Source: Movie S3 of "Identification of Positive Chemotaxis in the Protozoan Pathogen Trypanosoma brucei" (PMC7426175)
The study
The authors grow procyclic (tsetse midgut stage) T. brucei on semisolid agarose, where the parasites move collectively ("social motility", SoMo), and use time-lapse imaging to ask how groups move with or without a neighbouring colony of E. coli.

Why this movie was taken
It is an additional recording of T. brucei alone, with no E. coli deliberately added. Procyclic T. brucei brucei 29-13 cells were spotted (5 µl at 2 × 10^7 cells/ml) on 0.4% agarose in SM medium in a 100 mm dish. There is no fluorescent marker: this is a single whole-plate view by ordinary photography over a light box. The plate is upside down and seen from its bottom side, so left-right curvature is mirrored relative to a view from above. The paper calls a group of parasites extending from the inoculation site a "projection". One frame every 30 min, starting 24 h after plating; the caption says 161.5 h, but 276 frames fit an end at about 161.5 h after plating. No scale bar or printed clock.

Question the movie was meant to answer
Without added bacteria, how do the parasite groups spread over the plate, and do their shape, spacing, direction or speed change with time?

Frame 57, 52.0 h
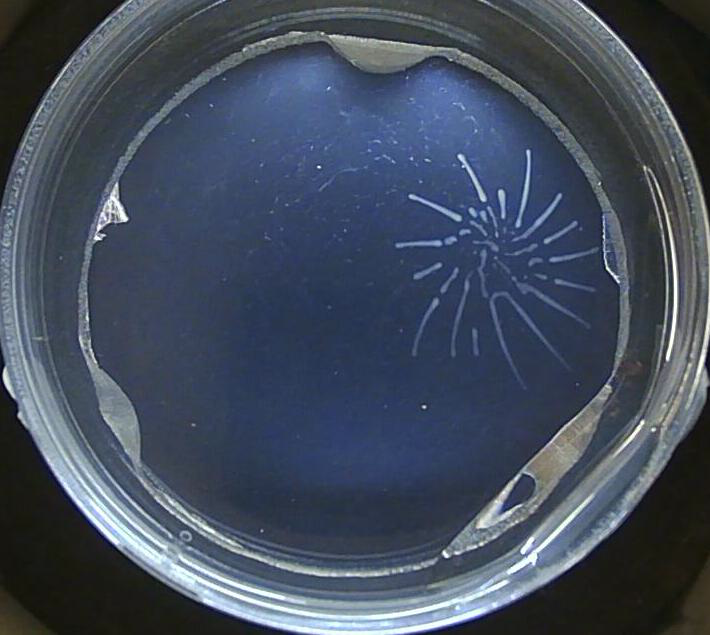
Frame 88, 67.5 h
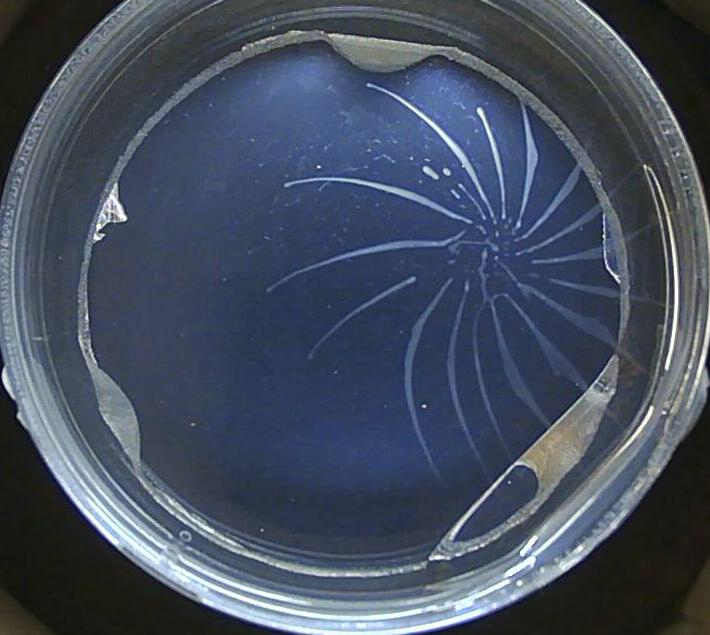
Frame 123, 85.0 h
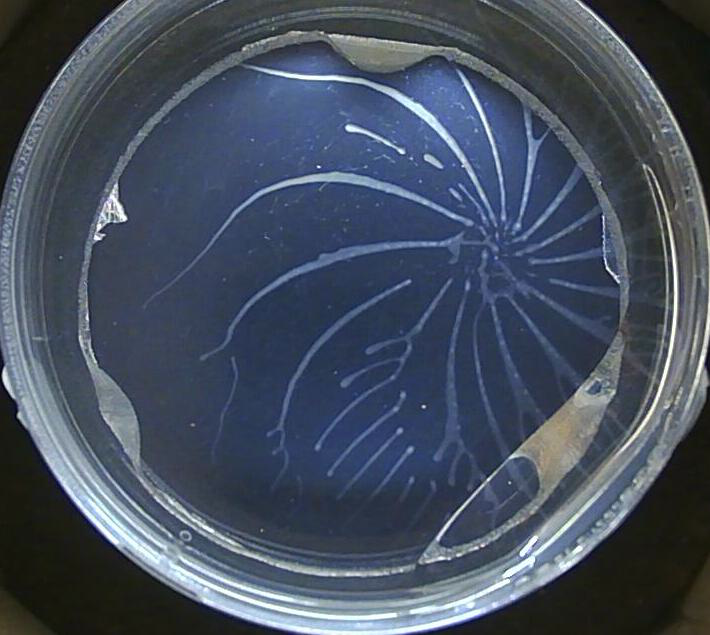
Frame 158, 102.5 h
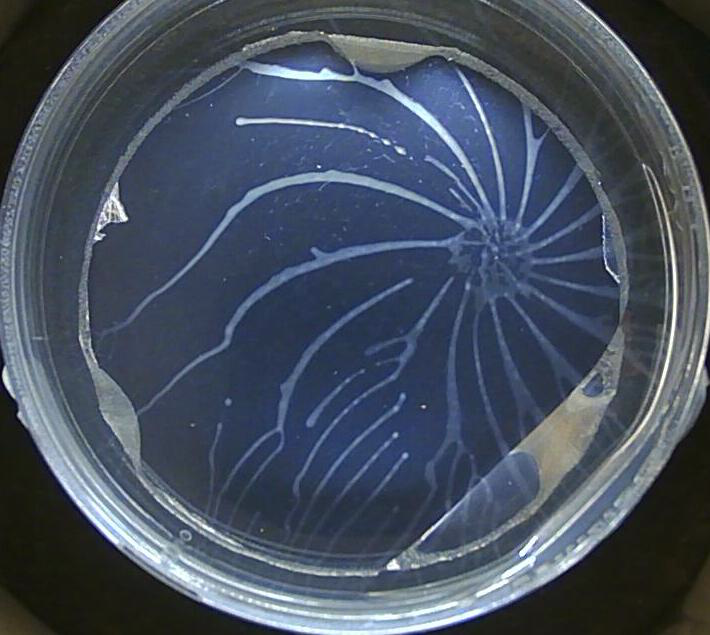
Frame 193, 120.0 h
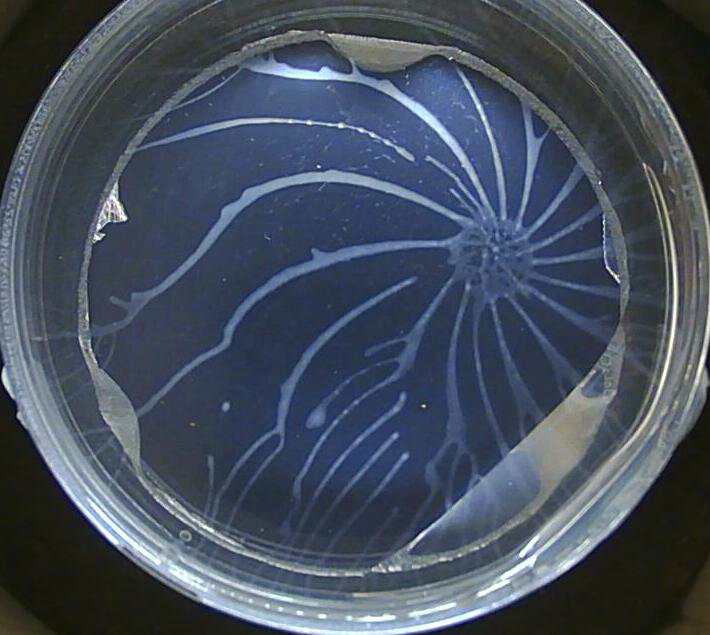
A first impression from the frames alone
A single projection turns into a comb of evenly spaced, parallel daughter groups, all from one side. Between about 71.5 and 85 h this stream first undulates, then sends out a row of side branches roughly 3-4 mm apart. All leave from the outer side facing the wide gap. They separate, the parent stretches between them empty, and they continue as parallel streams. The cells are therefore redistributed sideways, which differs from simple tip forking. Regular spacing suggests an instability with its own length scale, either crowding plus self-made repellent or a fluid-film instability. The one-sidedness suggests inhibition by the nearer neighbour. The pattern is visible; the cause is inference.

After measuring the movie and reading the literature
Parasite stream sheds parallel side streams
One widening stream of insect-stage trypanosomes sent six new streams sideways into the emptier part of its plate, an event the source paper already shows and interprets, and the trigger remains untested because other equally thick streams beside gaps did not do the same.

What triggers the comb is untested, and the simplest version of the paper's idea, a fixed crowding threshold, came out against. The event itself is real but counted once: 1 stream on 1 plate, 0 of 3 other whole-plate movies.

One stream of procyclic trypanosomes widened from 6.9 to 8.9 px between 67.5 and 72.5 h, then budded along one flank. Six arms appeared from the colony end outward, the first three at 71.0 h, the sixth at 73.5 h; six of six left on the outer flank. That side faced a gap of about 100 px, the other about 45 px. Three middle daughters ran parallel at 9-10 px/h, near the earlier speed of the parent tip; the two nearest the colony slowed to 3-5 px/h. The parent emptied between the outer arms, but two arms stayed attached. No drift or splice explains this. The arms are only loosely regular: gaps 16-28 px, CV 0.22-0.25, and not clearly beyond what mutual exclusion would give.

Thickening came first, and brightness fell as arms grew, so spillover into the freer side is reasonable. An open gap alone is not enough, because a Movie S1 stream with a 115 px gap never combed. But thickness alone is not enough either. The adjacent stream in this same movie grew broader and brighter beside a wide gap, even after allowing for its slant, and made no comb at the rows measured; S1 streams also became bright without combing. Something else, perhaps timing, cell state or film wetness, must differ. Beading in S1 shows that these films can break up, yet beads are symmetric and stationary, unlike the arms. Convex side and wide gap coincide here, so handedness is not excluded.

The source paper has the core. It reports lateral branching where spacing increases, thickening beforehand, and inhibition by neighbours. FIG S1 points an arrow at this very stream and FIG S3A shows the later comb. Figs 1, 3, 5, S2 and Table S1 add nothing on spacing or side. Later papers propose self-made acid gradients for projection spacing and model fingering with negative auto-chemotaxis plus boundary mechanics; bacterial tendrils are a parallel.

Verdict: an attractive event, seen once, mostly reported by its authors. What remains is a description of side, order and spacing, plus non-combing thick streams that count against a simple density rule. Replicates with film thickness, density and pH imaged together are needed.

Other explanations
1. Fluid-film instability as main cause (about 25%; may set the spacing). For: two S1 streams became strings of beads, mean 29 and 33 px apart (3.1 and 4.0 widths, CV 0.23; 8 beads each). Against: beads are symmetric and stationary, whereas these arms leave on one side and three keep moving at tip speed; ratio is 2.3 widths here. No film data, so untested.
2. Handedness or curvature picks the side, not the gap (about 20% for side choice alone). For: by eye most S3 branches leave the convex flank. Against: a small late spur lies on a concave side (frame 230), and S2 branches approach the bacteria from streams on both sides. Convex side and wide gap coincide in the comb, so this needs a plate that separates them.
3. Local gel wetness or a surface defect making this stream special (about 15%). No scratch or regular mark is visible beforehand; one speck lies near arm 1 only. Uneven wetness would not be visible.
4. Camera, drift or splice (under 1%).
5. Contaminant colony attracting cells (under 5%): none visible in the gap during budding; a spot is seen only later, after about 98 h in the supplied sheets.

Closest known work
Nearest: PMC7426175 (source, opened): same stream, thickening, lateral branching, gap and inhibition argument. What is left as new is descriptive only: side count, spacing, base-to-tip order, partial detachment, and the thick streams that did not comb.
Opened by keyword passages only: PMC8807625 (Shaw 2022) self-made pH gradients proposed to explain projection spacing; no comb found. PMC2813273 (Oberholzer 2010) projections advance only at the leading edge although flank cells move out and back; the comb is an exception. PMC5352147 exosomes as repellent. PMC11653114 (Kuhn 2024) colony finger metrics. PMC4214818 early procyclic stage. PMC10540860 P. aeruginosa tendrils repel neighbours, with chemical and fluid-film models: a bacterial parallel.
PMC13489481 (2026 model, opened at passages and from offset 75000): fingering needs boundary interaction plus negative auto-chemotaxis; branching rises at higher diffusion; chirality not captured.

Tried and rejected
Fixed density or width threshold: tested on the adjacent stream and on S1, and rejected. My first version gave this idea 70%; lowered to 50% for the wider spillover-plus-gap account. Gap alone as sufficient: rejected by S1. Strict regular spacing: only marginal after exclusion; the earlier p values in a check were too favourable. Inner-side arms: none. Drift and splice: none. Convex side versus wide gap: not separable here. Absolute brightness between plates or across the light box: not reliable. Movies S5 and S6 are E. coli contact close-ups, not opened. Tests that cannot be run on these files: pH or repellent imaging, film thickness, replicate plates, signalling mutants, passive particle streams.

